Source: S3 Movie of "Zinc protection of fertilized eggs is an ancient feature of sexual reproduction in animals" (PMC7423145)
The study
The authors image and measure zinc outside eggs of several animal species around fertilization or activation, and test how added zinc or zinc removal affects fertilization and early development.

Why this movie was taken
It is a control for the zinc imaging. Dejellied eggs of the frog Xenopus laevis are bathed in 50 µM FluoZin-3, a fluorescent zinc indicator that does not enter cells (green, brighter when it binds zinc), together with the zinc chelator TPEN (1 mM in the caption, 1.5 mM in the methods). Sperm are pipetted near the eggs about 1 min after imaging starts. Confocal microscopy, 5× objective, one image every 3-5 s according to the methods. In the frames the dark green fluorescence panel is on the left and bright-field on the right; the caption states the opposite order. One whole egg and part of a second are in view. Scale bar 750 µm. The printed clock runs from 00:00:00:00 to 00:00:03:36; its units are not stated for this movie.

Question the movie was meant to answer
With the chelator present, what happens to the FluoZin-3 signal and to the appearance of the eggs after sperm are added?

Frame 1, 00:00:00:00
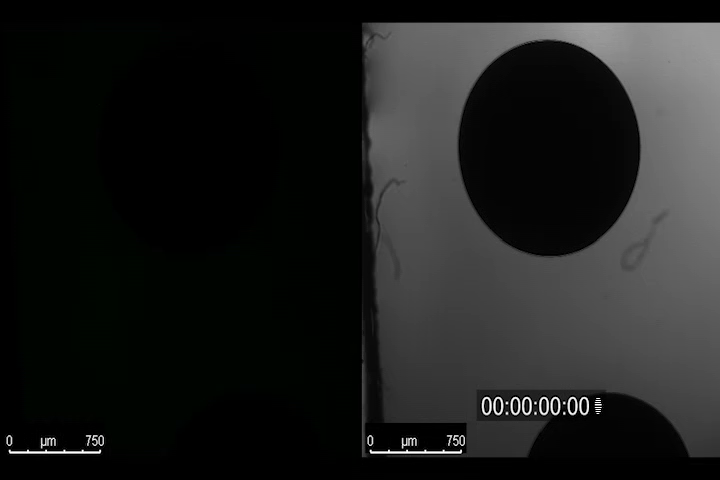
The system is the unfertilized egg of *Xenopus laevis*, a single cell more than a millimetre across that normally waits, arrested in metaphase II, for a sperm. Pigment and yolk make both eggs opaque to transmitted light. Beneath the plasma membrane of such eggs lie cortical granules, and outside it a thin vitelline envelope; the outer jelly has been removed here. In other work, sperm entry sets off a calcium wave that drives the granules to fuse with the membrane, and their contents help lift and harden the envelope against further sperm. The study asks whether zinc leaves the egg around this time.

FluoZin-3 stays outside the cell, so it can report only extracellular zinc. TPEN binds zinc far more tightly and should outcompete the dye, so a zinc-dependent signal should be lost. TPEN also crosses membranes, so it may deplete zinc inside the egg too.

At this moment the eggs appear quiescent, and sperm are not due for about a minute. The bath is almost dark, with no FluoZin-3 halo at either egg, consistent with little dye-accessible zinc. The whole egg has a smooth, intact margin with no visible gap beneath a raised envelope, though metaphase arrest itself cannot be seen.

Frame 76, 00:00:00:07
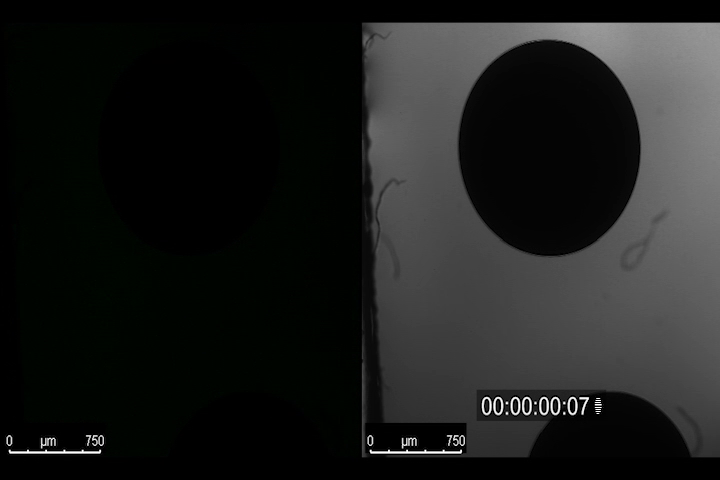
Neither egg shows any sign of activation over this interval, but the second egg is briefly jolted at its end. The whole egg keeps its smooth outline, with no raised envelope or surface contraction. FluoZin-3 shows no rim or spreading cloud at either egg, so there is no detectable rise in dye-accessible zinc outside them. The eggs are just discernible as silhouettes darker than the very faint bath, as expected if the dye stays outside these opaque cells and gives only a weak residual signal.

This darkness cannot yet be credited to TPEN blocking a zinc signal, because an egg that has not been activated may have released no zinc to capture. At 00:07 one image shows the second egg cut off flat and jagged below a horizontal break. The confocal scans row by row, so this is probably movement or an interruption during one scan rather than a change in the egg. It could mark a pipette arriving, though no pipette or sperm can be seen. Until then, this stretch is the baseline for the response to sperm.

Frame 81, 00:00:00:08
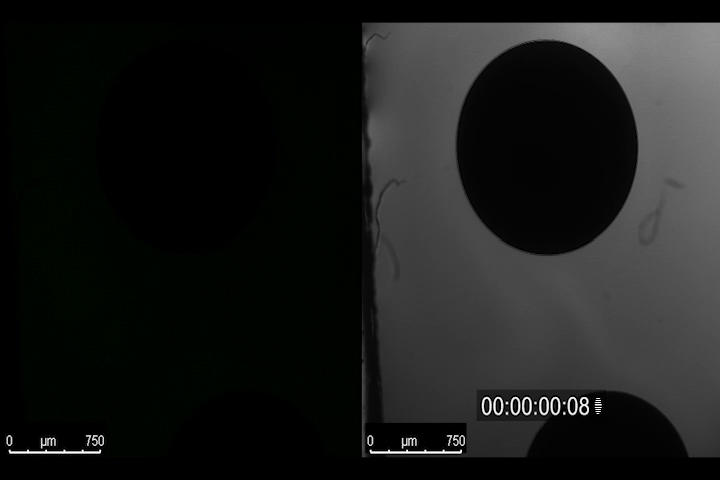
Both eggs still show no visible activation, but their surroundings are now being stirred. Just after the second egg's torn image, the whole egg sits slightly to one side with its size and margin unchanged, so it has probably been nudged by flow rather than contracting its cortex. The looped thread beside it swings much further, and the one near the second egg is carried out of view. Faint pale streaks cross the medium between the eggs. A jolt followed at once by streaks of different refractive index suits fluid being pipetted in, and sperm suspension is the likely candidate, although no sperm are resolved.

The timing fits. Each clock unit holds one new image, so at the reported 3-5 s per image this is about 25-40 s into the recording, fairly near the stated minute.

FluoZin-3 gains no rim or plume at either egg, so dye-accessible zinc outside them has not detectably risen. Even if sperm have just arrived, that says little about TPEN's effect yet: in other work, sperm must first cross the vitelline envelope and fuse before the calcium wave and granule release begin.

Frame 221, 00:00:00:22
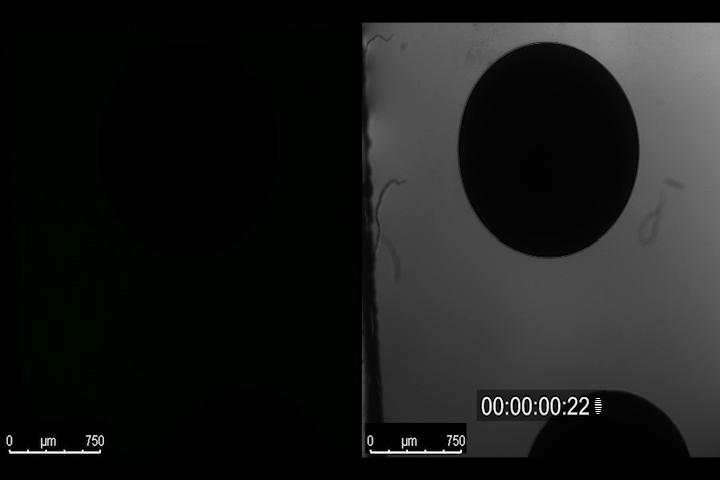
Neither egg has visibly activated, and the disturbance in the medium is settling. The pale streaks between the eggs fade early in the interval and the looped thread hangs almost still, as expected if a brief stream mixed into the bath. The whole egg drifts only slightly and keeps its size and smooth outline, with no detectable gap beneath its envelope. From about 00:16 a faint group of dark specks drifts in beside its upper margin and creeps along it. Arriving just after the stirring, these are probably clumped sperm or testis fragments from an added suspension, but jelly remnants or debris would look much the same, so sperm contact is not shown.

FluoZin-3 stays near-dark around both eggs, without a rim or plume. If sperm are present, TPEN may be capturing any zinc released, but eggs that have not yet fused with sperm would look the same. Sperm themselves may also be impaired by the chelator, so the dark bath alone cannot separate blocked detection from absent release.

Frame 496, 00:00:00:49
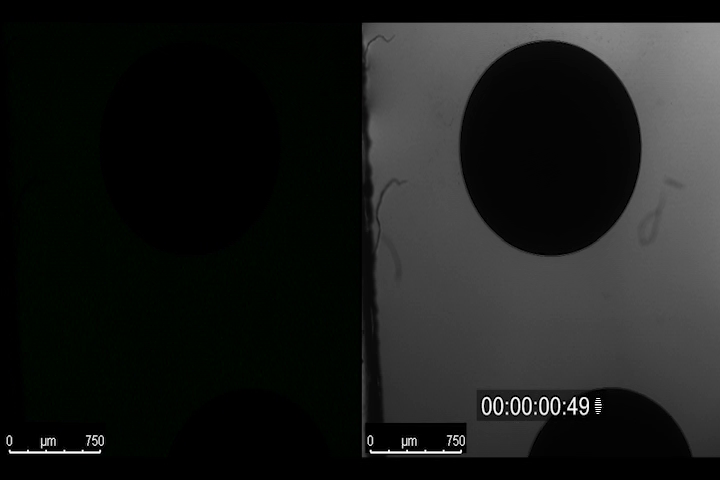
The eggs remain visibly unactivated, and the medium is now nearly still. The whole egg keeps its size and smooth margin, with no gap from a lifting envelope and no contraction at its outline. Both eggs creep slightly in the same direction while the looped thread stays in place, which is probably passive sliding or settling.

The dark specks slide from the egg's upper margin along its shoulder, thinning as they go, and by about 00:37 a smaller clump has come almost to rest just off the flank. This slow slide shows that they were not firmly bound to the envelope at first. They still bring possible sperm clumps close to the egg, but neither sperm nor contact is resolved.

FluoZin-3 still shows no rim or plume, so no dye-accessible zinc is building up outside either egg. Without a visible sign of activation, TPEN masking released zinc, TPEN impairing fertilization, and eggs that have simply not yet met sperm all remain possible.

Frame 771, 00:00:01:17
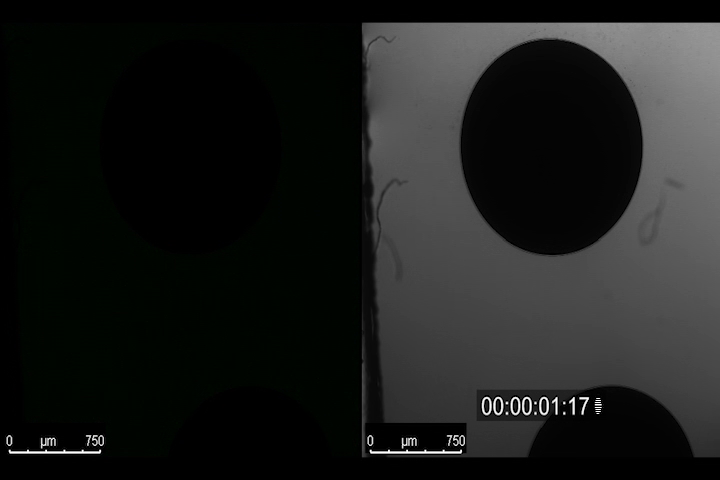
Neither egg activates visibly over this interval. Both creep a pixel or two further in the same direction while the threads near the whole egg stay put, which fits continued passive sliding in still medium better than contraction of the cortex. The whole egg keeps its size to within about 1% and its smooth margin, with no gap opening beneath a lifted envelope. A few faint specks lie off its upper flank, but nothing shows that they are sperm or that they touch the egg.

FluoZin-3 remains near-dark, without a rim or plume at either egg, so any zinc outside them stays below what the dye can report in the presence of TPEN.

With one image per clock unit and 3-5 s per image, about four to six minutes of recording have now passed. The stirring at 00:08 is therefore the event nearest the stated time of sperm addition. If it did bring sperm, the eggs have had several minutes without a response. In other work, *Xenopus* eggs depolarized on average nearly seven minutes after sperm were added [PMC13669407], so this silence cannot yet be blamed on the chelator.

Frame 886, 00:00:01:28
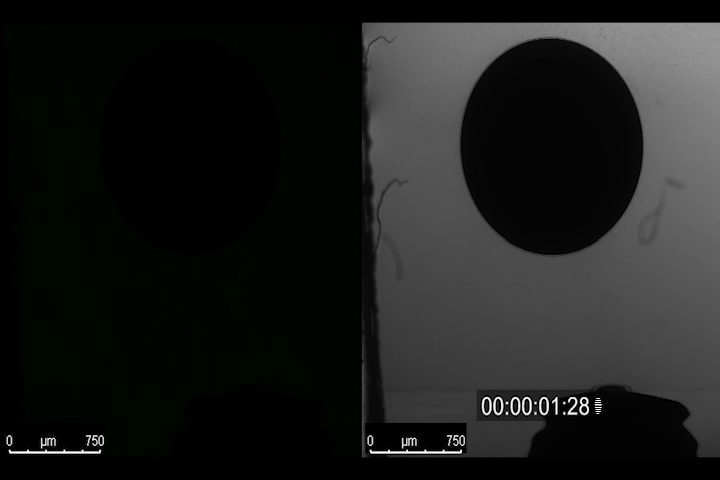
The second egg is probably being jolted by fluid or a pipette again, rather than responding from within. It keeps its smooth dome through 01:27, then abruptly shows a jagged, laterally displaced outline, much like the torn image at 00:07. The confocal builds each image row by row, and a faint horizontal break crosses the medium at the level where the distortion begins, so an egg moving, or a scan interrupted, partway through would look torn. Rupture of its membrane and envelope is not excluded, but the dome was whole again after the first such image. A cortical contraction would be expected to be slower and smoother.

The whole egg, mostly scanned before that break, keeps its smooth margin, without a lifted envelope. FluoZin-3 shows no plume even at the disturbed egg, so no dye-accessible zinc is detected outside it with TPEN present. At 3-5 s per image this is about four and a half to seven minutes into the recording, later than the stated sperm addition. A second addition is therefore plausible, but the movie does not show which addition carries sperm.

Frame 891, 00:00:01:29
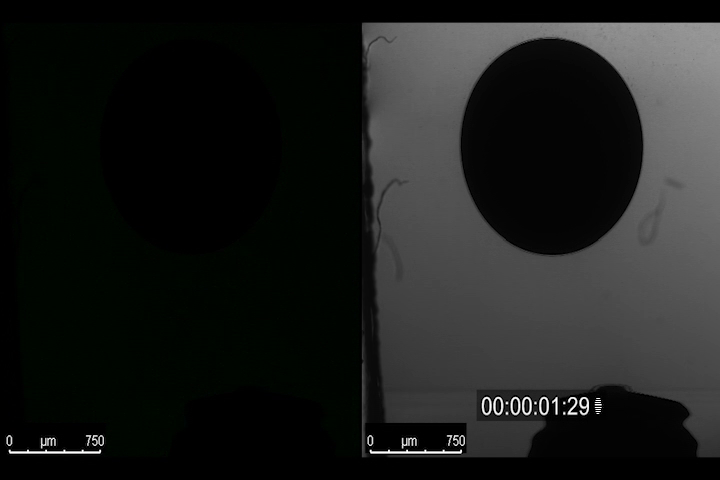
Neither egg visibly changes over this interval, and this is probably the same scan still being displayed rather than a new look at the eggs. The second egg keeps exactly the same jagged outline, and the faint horizontal break in the medium beside it is also unchanged. With a new image acquired only every few seconds, the persistence of that shape does not show that the egg is truly deformed. Movement during the scan and rupture of its surface therefore remain as open as before.

The whole egg keeps its smooth margin, with no envelope lifting away from it. FluoZin-3 gains no rim or plume at either egg, and its slight change in the bath is no more than flicker. No zinc release is detected in the presence of TPEN, but if sperm have only just been added, the eggs have had almost no time to be fertilized.

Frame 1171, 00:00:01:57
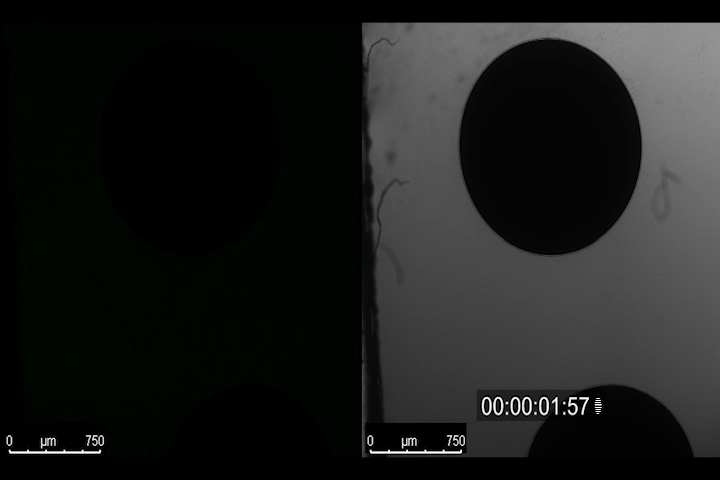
Sperm have very probably been added by now, but neither egg shows a visible response. In the very next image, at 01:29, the second egg is a smooth dome again and stays so, which strongly favours a disturbed scan over rupture: a torn egg would not regain its curve within seconds or leave no yolk in the medium. In that same image a granular cloud with dark clumps enters beside the whole egg's upper flank, then drifts slowly and partly thins. It resembles the clumped sperm suspension pipetted in at the start of the authors' chelator-free movie, though stirred-up debris is possible. It may be a second dose after the one suspected at 00:08. Individual sperm, and any binding to the envelope, are not resolved.

The jolt nudges the whole egg back along its earlier creep, but its size stays within 1-2% and its margin smooth, without a lifted envelope or contraction. FluoZin-3 stays near-dark at both eggs, so no dye-accessible zinc is detected with TPEN present. Only about one and a half to two and a half minutes have passed since this cloud arrived. That is shorter than the roughly three minutes the chelator-free movie needs for its first egg to respond, so it is too early to call fertilization failed.

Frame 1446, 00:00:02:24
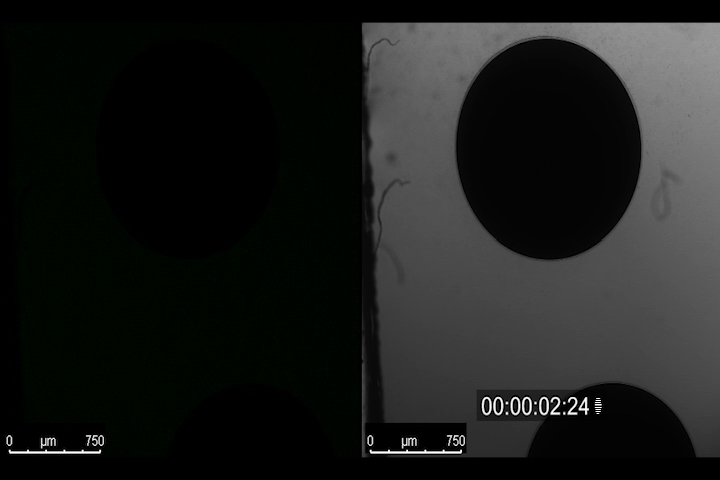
The whole egg is probably showing its first response to sperm: a thin, paler band now separates part of its dark upper margin from a fine outer line, as expected if the vitelline envelope is beginning to lift. The silhouette stays steady until about 02:11, then grows by roughly 2%, its lower margin advancing in small steps while the opposite margin barely moves. Sliding alone would not enlarge it. Cortical granule contents drawing water beneath the envelope could raise it, while the egg's own growing outline may reflect cortical relaxation and flattening. A change of focus or tilt could mimic part of this.

If this is activation, TPEN has not blocked it, though pricking or jolting, or zinc depletion itself, could trigger it without sperm, so fertilization is not shown. The second egg shifts too little to judge.

FluoZin-3 shows no rim or plume even now, which begins to favour chelation of any released zinc over an egg that has simply not activated.

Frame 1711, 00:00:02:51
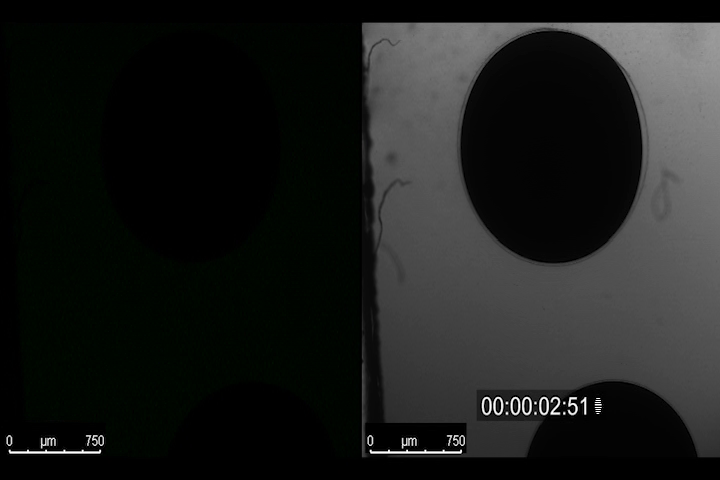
The whole egg is now very probably activated: its vitelline envelope stands clear of the cell around nearly the entire visible outline. The gap shows along the lower flank by 02:33 and widens abruptly on the opposite upper flank between 02:46 and 02:51. Separation on opposite sides makes focus or tilt a poor explanation for the envelope lifting. Cortical granule contents are probably drawing water into this perivitelline space. The uneven order could reflect a spreading wave of granule release, but an off-centre egg would look similar.

The egg itself broadens slightly until about 02:42, then narrows and lengthens as its upper margin advances. This may be cortical contraction or a newly freed egg tilting or reshaping, since only its outline is visible. The second egg shows no clear envelope lift.

FluoZin-3 still shows no rim or plume, even around the activated egg. TPEN therefore has not prevented envelope lifting, and the dark bath fits chelation of any zinc released, though the movie cannot show that release occurred or that sperm triggered activation.

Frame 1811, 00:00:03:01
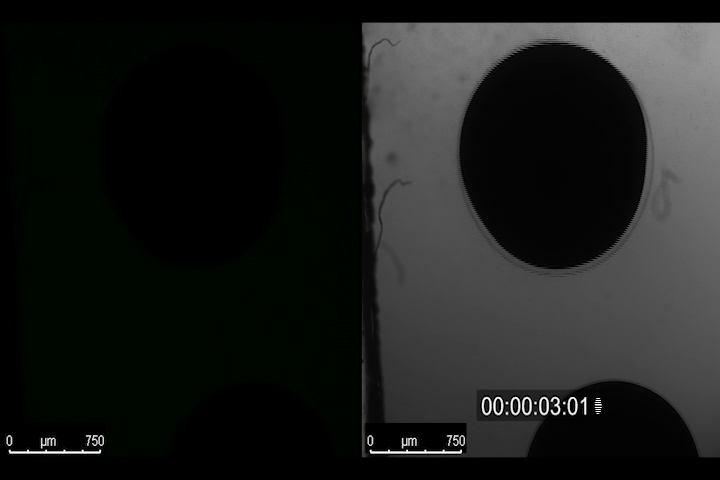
The activated egg is now reshaping inside its lifted envelope, probably as a band of altered cortical tension sweeps down it. A flattened stretch has formed on each upper flank, and by 03:01 both have travelled toward the lower end. One makes a blunt shoulder about level with the middle of the egg; the other straightens the opposite lower flank, so that the cell tapers. By 03:01 the egg is slightly shorter and broader, and the perivitelline space is wider along the tapered lower flanks.

The two flattenings descend together on opposite sides. An egg simply rolling in the image plane would carry its features the same way round, so a cortical wave fits better, perhaps related to the cortical contraction known after fertilization in *Xenopus* [PMC4227238]. Tilting toward or away from the viewer could still contribute. The upper margin's earlier advance reverses, so it was not sustained elongation.

The comb-like margin at 03:01 is two successive images interleaved, not surface blebbing. The second egg remains a smooth dome without a clear envelope lift.

FluoZin-3 stays near-dark around the egg as the space widens. This remains consistent with TPEN capturing released zinc while letting these surface changes proceed, but release itself remains unseen.

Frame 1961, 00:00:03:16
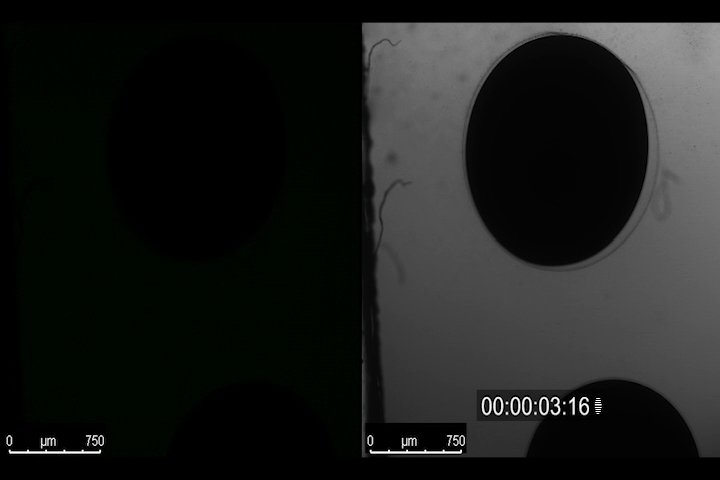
The first wave of flattening is reaching the lower end of the activated egg, and the perivitelline space is now lopsided. Until about 03:08 the straightened lower flank leaves a wide gap. That flattened stretch then keeps travelling downward to the egg's lower end, and by 03:16 the flank behind it is rounded again and almost touches the envelope. The flattening on the opposite flank descends more slowly and fades, but that flank withdraws, opening a broad crescent there, and the egg becomes slightly narrower and longer.

Because one gap closes as the other opens, the crescent reflects displacement of the cell as well as any added fluid. A band of cortical tension moving toward the lower end would flatten each stretch as it arrives and let it round up behind, as seen here. Tilting of a non-spherical egg could add to this, and the opaque cell hides the pigment that could show rotation. The second egg still shows no clear envelope lift.

FluoZin-3 does not brighten even in the enlarged crescent, so no dye-accessible zinc is detected beside the egg surface. Chelation by TPEN explains this well, though poor dye entry beneath the envelope could contribute.

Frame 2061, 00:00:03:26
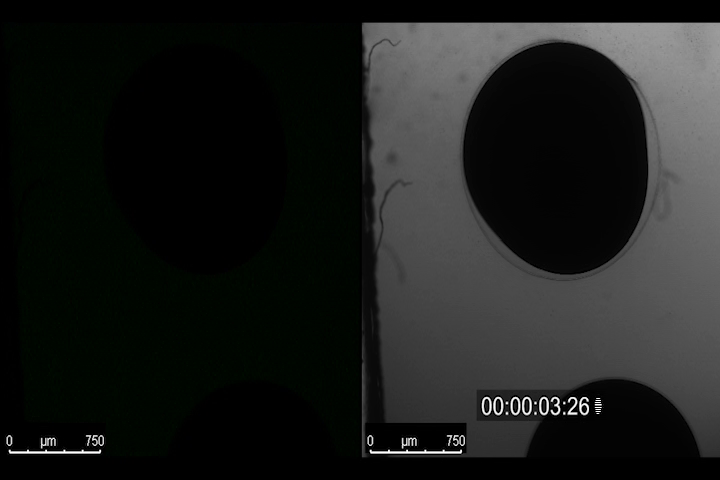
A second round of flattening is sweeping down the activated egg, again from both flanks, probably as successive waves of cortical tension. From about 03:18 the lower flank beside the broad crescent straightens, almost denting at 03:21, and this stretch runs quickly around the lower end. Meanwhile a new flattening descends the opposite flank and reaches its lower part by 03:26, so the two run together there. Another forms higher beside the crescent; it moves little but becomes the straightest stretch of the outline. The perivitelline gap opens and closes as these bands pass.

Rolling of a rigid egg explains converging bands poorly, though tilting could still contribute. The outline area changes by only about 2%, consistent with redistributed cytoplasm, and cell and envelope shift together while nearby threads stay put. At the reported 3-5 s per image, this interval lasts about 30-50 s.

FluoZin-3 shows no local signal throughout, so no dye-accessible zinc is detected in TPEN while this movement goes on. The second egg remains a smooth dome.

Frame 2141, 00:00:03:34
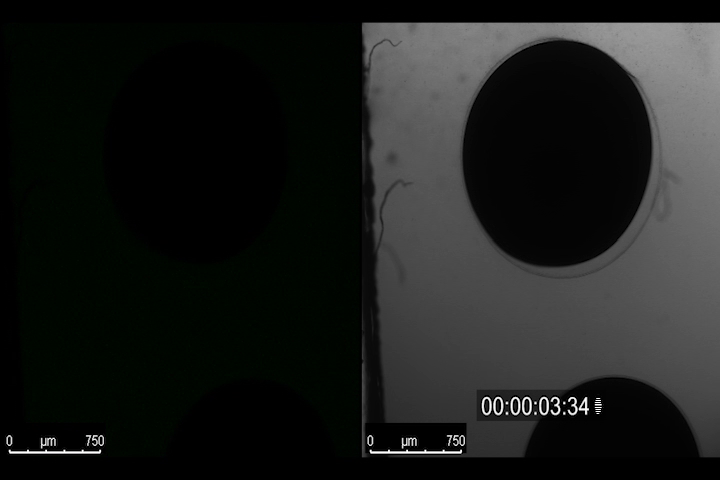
The activated egg is rounding up again inside its envelope as the second wave of flattening reaches the lower end and the tension probably relaxes. The straight lower flank becomes still straighter and shifts toward the lower end until about 03:31, then rounds abruptly by 03:33 as the lower margin withdraws. The opposite flank meanwhile loses its flattening and bulges back into its crescent, leaving the widest perivitelline gap around the lower end. The egg becomes slightly shorter and broader with little change in outline area, which fits cytoplasm being pushed around within an intact cell.

The flattening again travels downward on each flank and fades near the lower end, so this repeats the first sweep. That repetition suits recurring contraction waves better than one passive settling, though tilting may contribute.

The second egg may now be starting its own response. From about 03:30 a thin band bounded by a finer outer line appears along its exposed flank and widens, much as the first egg's envelope lift began. Only part of this egg is in view, so the lift is probable rather than certain. FluoZin-3 remains near-dark at both eggs, without detectable extracellular zinc in TPEN.

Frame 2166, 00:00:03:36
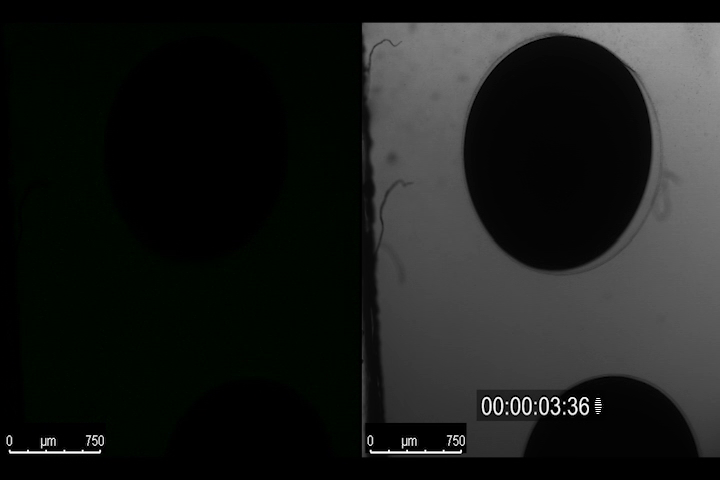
The activated egg is elongating again inside its envelope, so its rounding by 03:34 was a brief phase of continuing deformation rather than lasting relaxation. Its upper and lower margins both advance while its width falls slightly. The lower end pushes into the perivitelline space and nearly closes the gap there, first in one step by 03:35, then more as the end tapers and the adjoining flank straightens. Cortical tension squeezing cytoplasm lengthwise would explain this, though tilting could add to it. The envelope shifts slightly with the cell and stays smooth, so cell and envelope both appear intact.

The second egg keeps the thin band and fine outer line along its exposed flank to the last image, so its envelope is probably beginning to lift.

FluoZin-3 stays near-dark to the end, with no rim or plume. In this movie, then, one egg lifts its envelope and keeps reshaping, and the other probably follows late, without detectable extracellular zinc, which fits TPEN capturing any that is released. Zinc release, sperm entry and later development remain unseen, so the movie supports activation in TPEN but not fertilization itself.

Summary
A *Xenopus* egg normally waits in metaphase II. In other work, sperm entry starts a calcium wave and cortical granule release, and the granule contents lift the vitelline envelope. Here FluoZin-3 can report only zinc outside the cell, and TPEN should outcompete it.

Each clock unit holds one new image, so at the reported 3-5 s per image the movie lasts about 11-18 minutes. Fluid was probably added twice, at about 00:08 and 01:29: each time the second egg's image was torn for one scan and specks or clumps then drifted past the whole egg. The first is nearer the stated time of sperm addition; the second brought the clearer cloud. Both eggs looked quiescent until about 02:11.

The whole egg's outline then grew. A lifting envelope showed by 02:24 and stood clear around most of the cell by 02:51, so this egg very probably activated. From about 02:50 to 03:36 it reshaped inside its envelope, as two rounds of flattening swept down both flanks to the lower end. From about 03:30 the second egg's envelope probably began to lift too.

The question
The movie answers this largely. With TPEN present, FluoZin-3 shows no rim or plume at either egg. The bath brightens very slightly, but from the start and evenly near and far from the egg, so this is not local release. In the authors' movie without chelator, measured the same way, signal beside the first egg to respond rises more than threefold, beginning about three minutes after sperm arrive. The whole egg nevertheless changes, with a close-fitting margin at 01:57 but a separate envelope and perivitelline space at 03:01 and 03:36.

Activation without a halo makes simple failure to respond a poor explanation for the darkness. Together with the halo in the chelator-free movie, the result fits TPEN capturing released zinc, although release itself is not seen here. Sperm entry and later development are not seen, so fertilization is not established.

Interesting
1. *Waves of flattening.* Flattened bands descend both flanks together, twice, covering about 60° of the outline in 12-18 images, or roughly 10-20 µm/s if the scale and interval hold. Rolling in the image plane would carry both flanks' features the same way round, so I favour actomyosin contraction waves that proceed in TPEN; tilting could contribute. Imaging surface marks with labelled actin, with and without myosin inhibition, would test this.

2. *A larger silhouette.* Between 01:57 and 03:36 the cell outline becomes about 9% longer, 3-4% wider and 12% larger in area, most of it before the reshaping begins. Volume is unknown: the cell may relax and flatten once its envelope lifts, or swell. Spontaneous or stress-induced overactivation of *Xenopus* eggs also combines cortical contraction with enlargement [PMC11121189], and I cannot exclude it. The panels may be stretched vertically, so absolute shape is unreliable. Three-dimensional imaging and later cleavage would separate these.

3. *One egg responds first.* The second egg's probable lift trails by about 65 images, some 3-5 minutes. The two eggs in the chelator-free movie are also staggered, by about two and a half minutes, so uneven sperm contact could suffice. TPEN or jolting could instead have activated them: zinc chelation can activate mouse eggs [PMC12698087]. Sham additions without sperm, calcium imaging and counts of sperm nuclei and cleavage across many eggs would help.

